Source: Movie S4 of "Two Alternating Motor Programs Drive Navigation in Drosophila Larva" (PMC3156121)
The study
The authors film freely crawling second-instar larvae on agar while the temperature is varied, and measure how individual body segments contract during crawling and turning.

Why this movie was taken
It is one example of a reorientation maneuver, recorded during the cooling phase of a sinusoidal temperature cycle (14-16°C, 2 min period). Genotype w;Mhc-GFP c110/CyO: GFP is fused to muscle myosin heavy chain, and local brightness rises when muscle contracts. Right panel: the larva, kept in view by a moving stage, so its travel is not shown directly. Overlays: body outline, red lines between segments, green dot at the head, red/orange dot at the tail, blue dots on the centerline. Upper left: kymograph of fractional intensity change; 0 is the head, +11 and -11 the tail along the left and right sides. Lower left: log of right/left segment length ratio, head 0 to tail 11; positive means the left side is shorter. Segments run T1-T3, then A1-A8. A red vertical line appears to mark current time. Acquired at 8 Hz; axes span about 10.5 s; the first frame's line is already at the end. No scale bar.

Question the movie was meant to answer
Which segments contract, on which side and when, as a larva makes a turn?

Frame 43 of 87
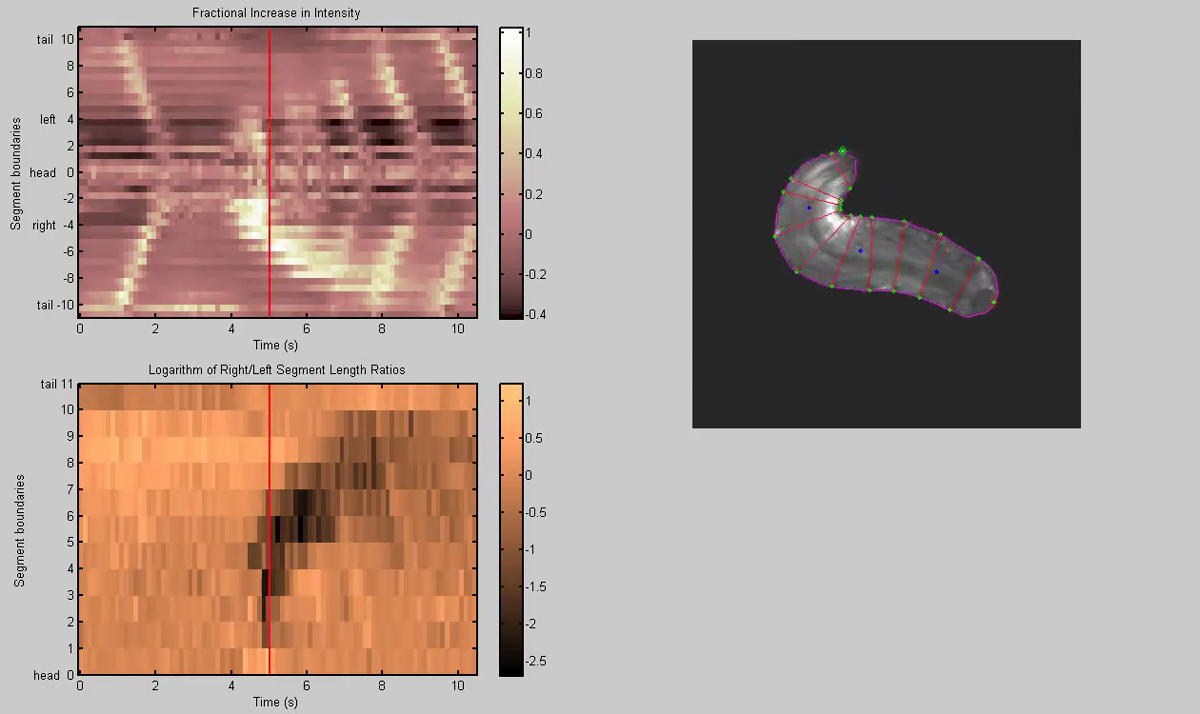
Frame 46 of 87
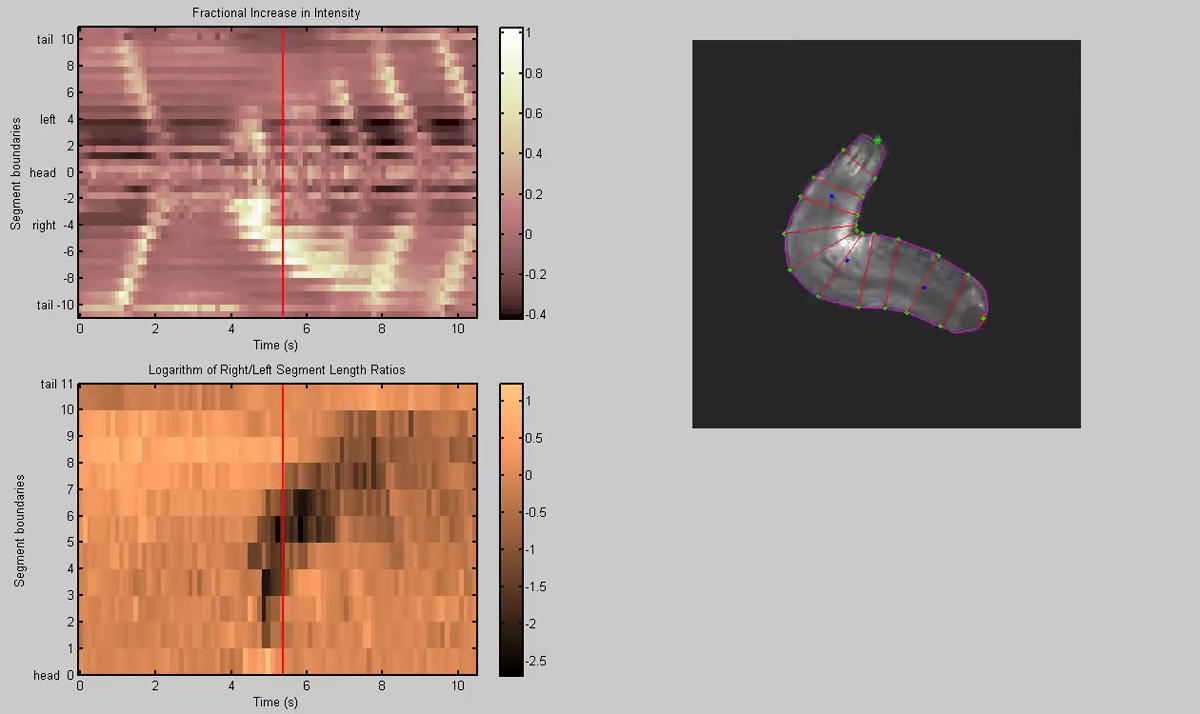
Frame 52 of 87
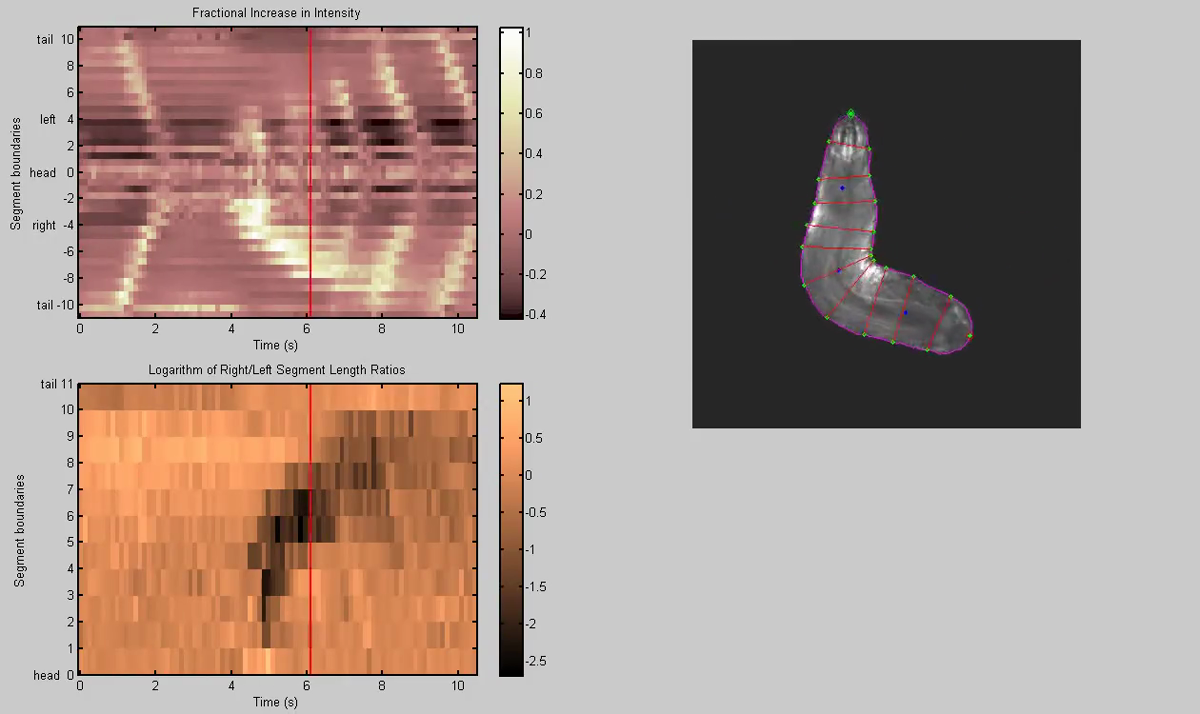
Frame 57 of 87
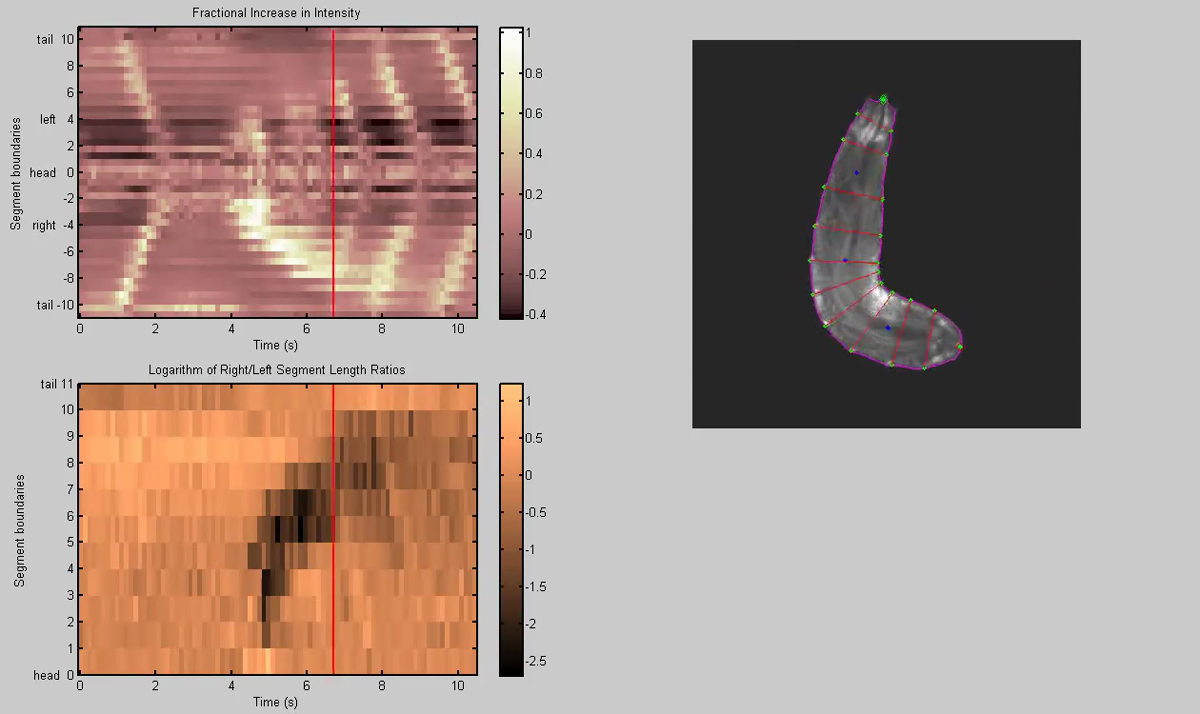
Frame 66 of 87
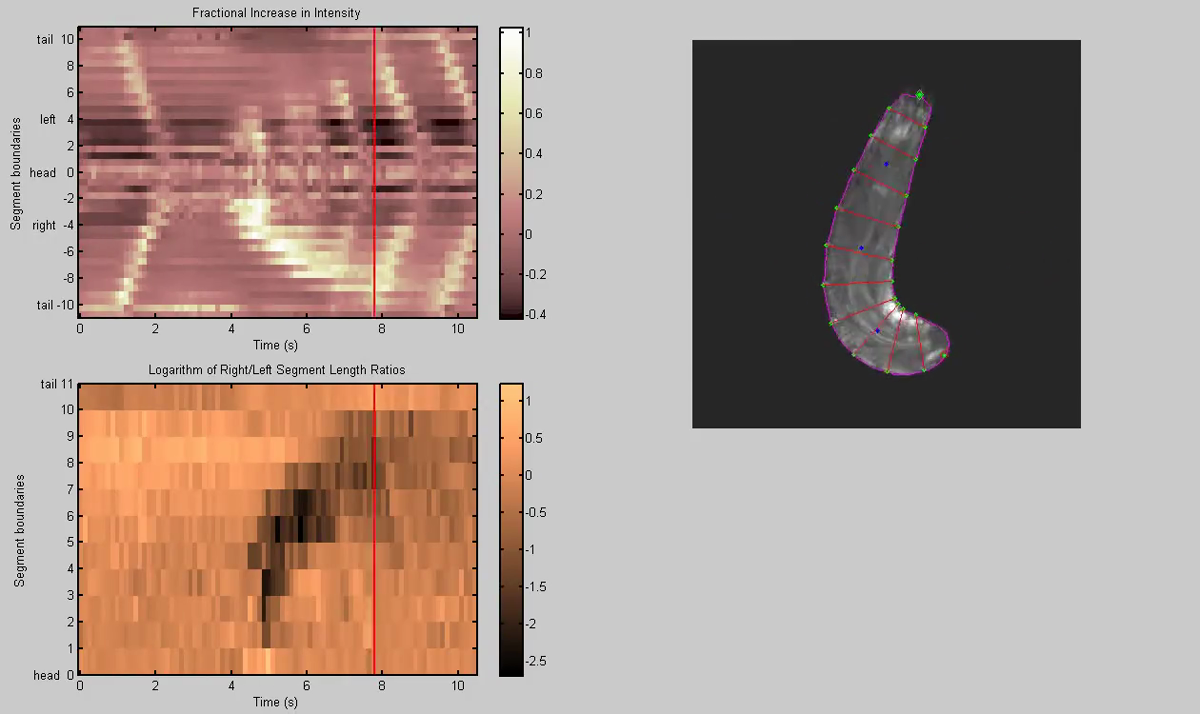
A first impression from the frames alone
Headward waves seem to start further back each time, at or near the moving bend, until a full stride begins at the tail. In the frames, a left-flank contraction sits around T3-A2 at about 5.5-6.1 s. A clearer partial wave starts around A2-A4 at about 6.7-7.0 s and reaches T2-T3 by about 7.5 s. The next wave starts at the tail at about 7.7 s, when the bend has reached A5-A7. The left half of the intensity kymograph also shows patches starting progressively nearer the tail. Forward waves are known from other work to start mostly at the rear, so starts in mid-body are notable. The inference is that the one-sided bend sets the rear limit of the segments free to run the forward program, so strides are truncated at the bend. The 6.7 s wave is fairly clear. The 5.5-6.1 s event may be only left-side contraction or recoil.

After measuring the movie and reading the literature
Crawling waves restart at the moving bend
After a sharp turn a fly maggot's first crawling waves start in the middle of the body, in or near the bend, and later ones start further back until they start near the tail; the source paper already reports starts within the bend.

A crawling maggot normally moves by contraction waves that begin at the tail. The first reader noted that after a sharp right turn waves seem to begin in mid-body, further back each time. In this movie one such wave is clear: at 6.8 s the outer flank lights up in A4, then A3, A2 and T3, while A6-A7 stay flat. Independently measured lengths agree, with A4 and A3 shortest at frame 60, A2 at 61, T3 at 62 and T2 at 64. The earlier 5.5-6.1 s event is marginal. Intensity suggests A3, A2, T3 in order, but in length A2, A1 and T3 are short together and released together, so release of the head sweep is not excluded. The wave at 7.7-7.9 s already starts at A7.

The other large-sweep movie, S5, also has mid-body starts: two robust waves after its right sweep and its only wave after the left sweep. By contrast 4 of 4 post-sweep waves in S2, 3 of 3 in S3 and 4 of 4 straight-crawling waves in S1 start at A7 at the two lower thresholds; at the strictest threshold a few lose their weak rear segments.

The bent zone moves tailward over the same seconds. Two measurements speak against the first reader's inference that the bend sets the rear limit. Small bends do not truncate waves, and in this movie the start jumps from A4 to A7 although the peak of asymmetry is at A5 both times. Recovery with time or wave number is therefore a live rival. Each wave also moves the bend itself, so three sweeps in two movies cannot show what causes what; feedback and mechanics are untested.

The source paper has this. Fig. 7 is this movie, with an arrow on the 5.5 s patch marking peristalsis resuming near the bend. The text says each subsequent wave is also initiated within the bent portion, and cites this movie. Fig. 9B shows the chance of a bend start rising from zero below 60 degrees to one above 140. The authors suggest proprioceptive feedback. Later work on the isolated nerve cord found that mid-body segments can start forward waves once posterior ones are removed.

What is left is a plot of each wave's start against the bend at that moment: a refinement of a published result. The effect is real for the clear waves, occurs in both large-sweep movies, and is already in the source paper.

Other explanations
1. Start site recovers with time or wave number after the stop, not with the bend (about 0.3 as a contributor). For: the A4 to A7 jump in S4 without a matching jump of the asymmetry peak. Against: S2 and S3 start at A7 at once, though their bends are also smaller.
2. The 5.5-6.1 s event is release of the head sweep rather than a wave (about 0.5, that event only). For: near-synchronous A2-T3 shortening and release in length. Against: weak A3-A2-T3 order in intensity, and the authors mark it as peristalsis resuming.
3. The 6.8 s wave really starts further back but too weakly to see (about 0.1). Against: outer A6-A7 flat and A5 about 0.06, while the same measure sees these segments in the 1.1, 7.9 and 9.5 s waves. For: detector starts shift with threshold in S3 and S5.
4. Hand-placed boundaries, focus or scaling (below 0.03). Length and intensity agree, and raw frames show the bright band moving headward.

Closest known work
PMC3156121 (opened; source and nearest): the same phenomenon in the same movie, with statistics on the first wave. Left over: only a wave-by-wave plot of start segment against bend.
PMC4637366 (opened, passages): in isolated CNS forward waves normally start in A7-A8/9, but after ablations they still occur until cuts reach A2/3, so anterior segments are latent initiators. Same capacity; differs in having no body or bend, and lesions.
PMC6636753 (opened, passages): mechanical model coupling bending and peristalsis, citing the source; passages read give no start position at a bend.
PMC6624193 (opened, passages): proprioceptors report asymmetric deformation in turning; no wave starts measured.
PMC4446794, PMC10409504 (opened, passages): turns and forward waves; nothing on bend-linked starts in what I read.

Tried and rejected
Three earlier tries at segment lengths misplaced head or contour and were discarded; a check is used. Recoil was rejected for the 6.8 s wave, not for the 5.5 s event. The claim that starts track the bend peak wave by wave was dropped after a check. Inner-side lengths were not usable because dots merge in the fold. Five searches found no bend-linked wave starts outside the source paper.

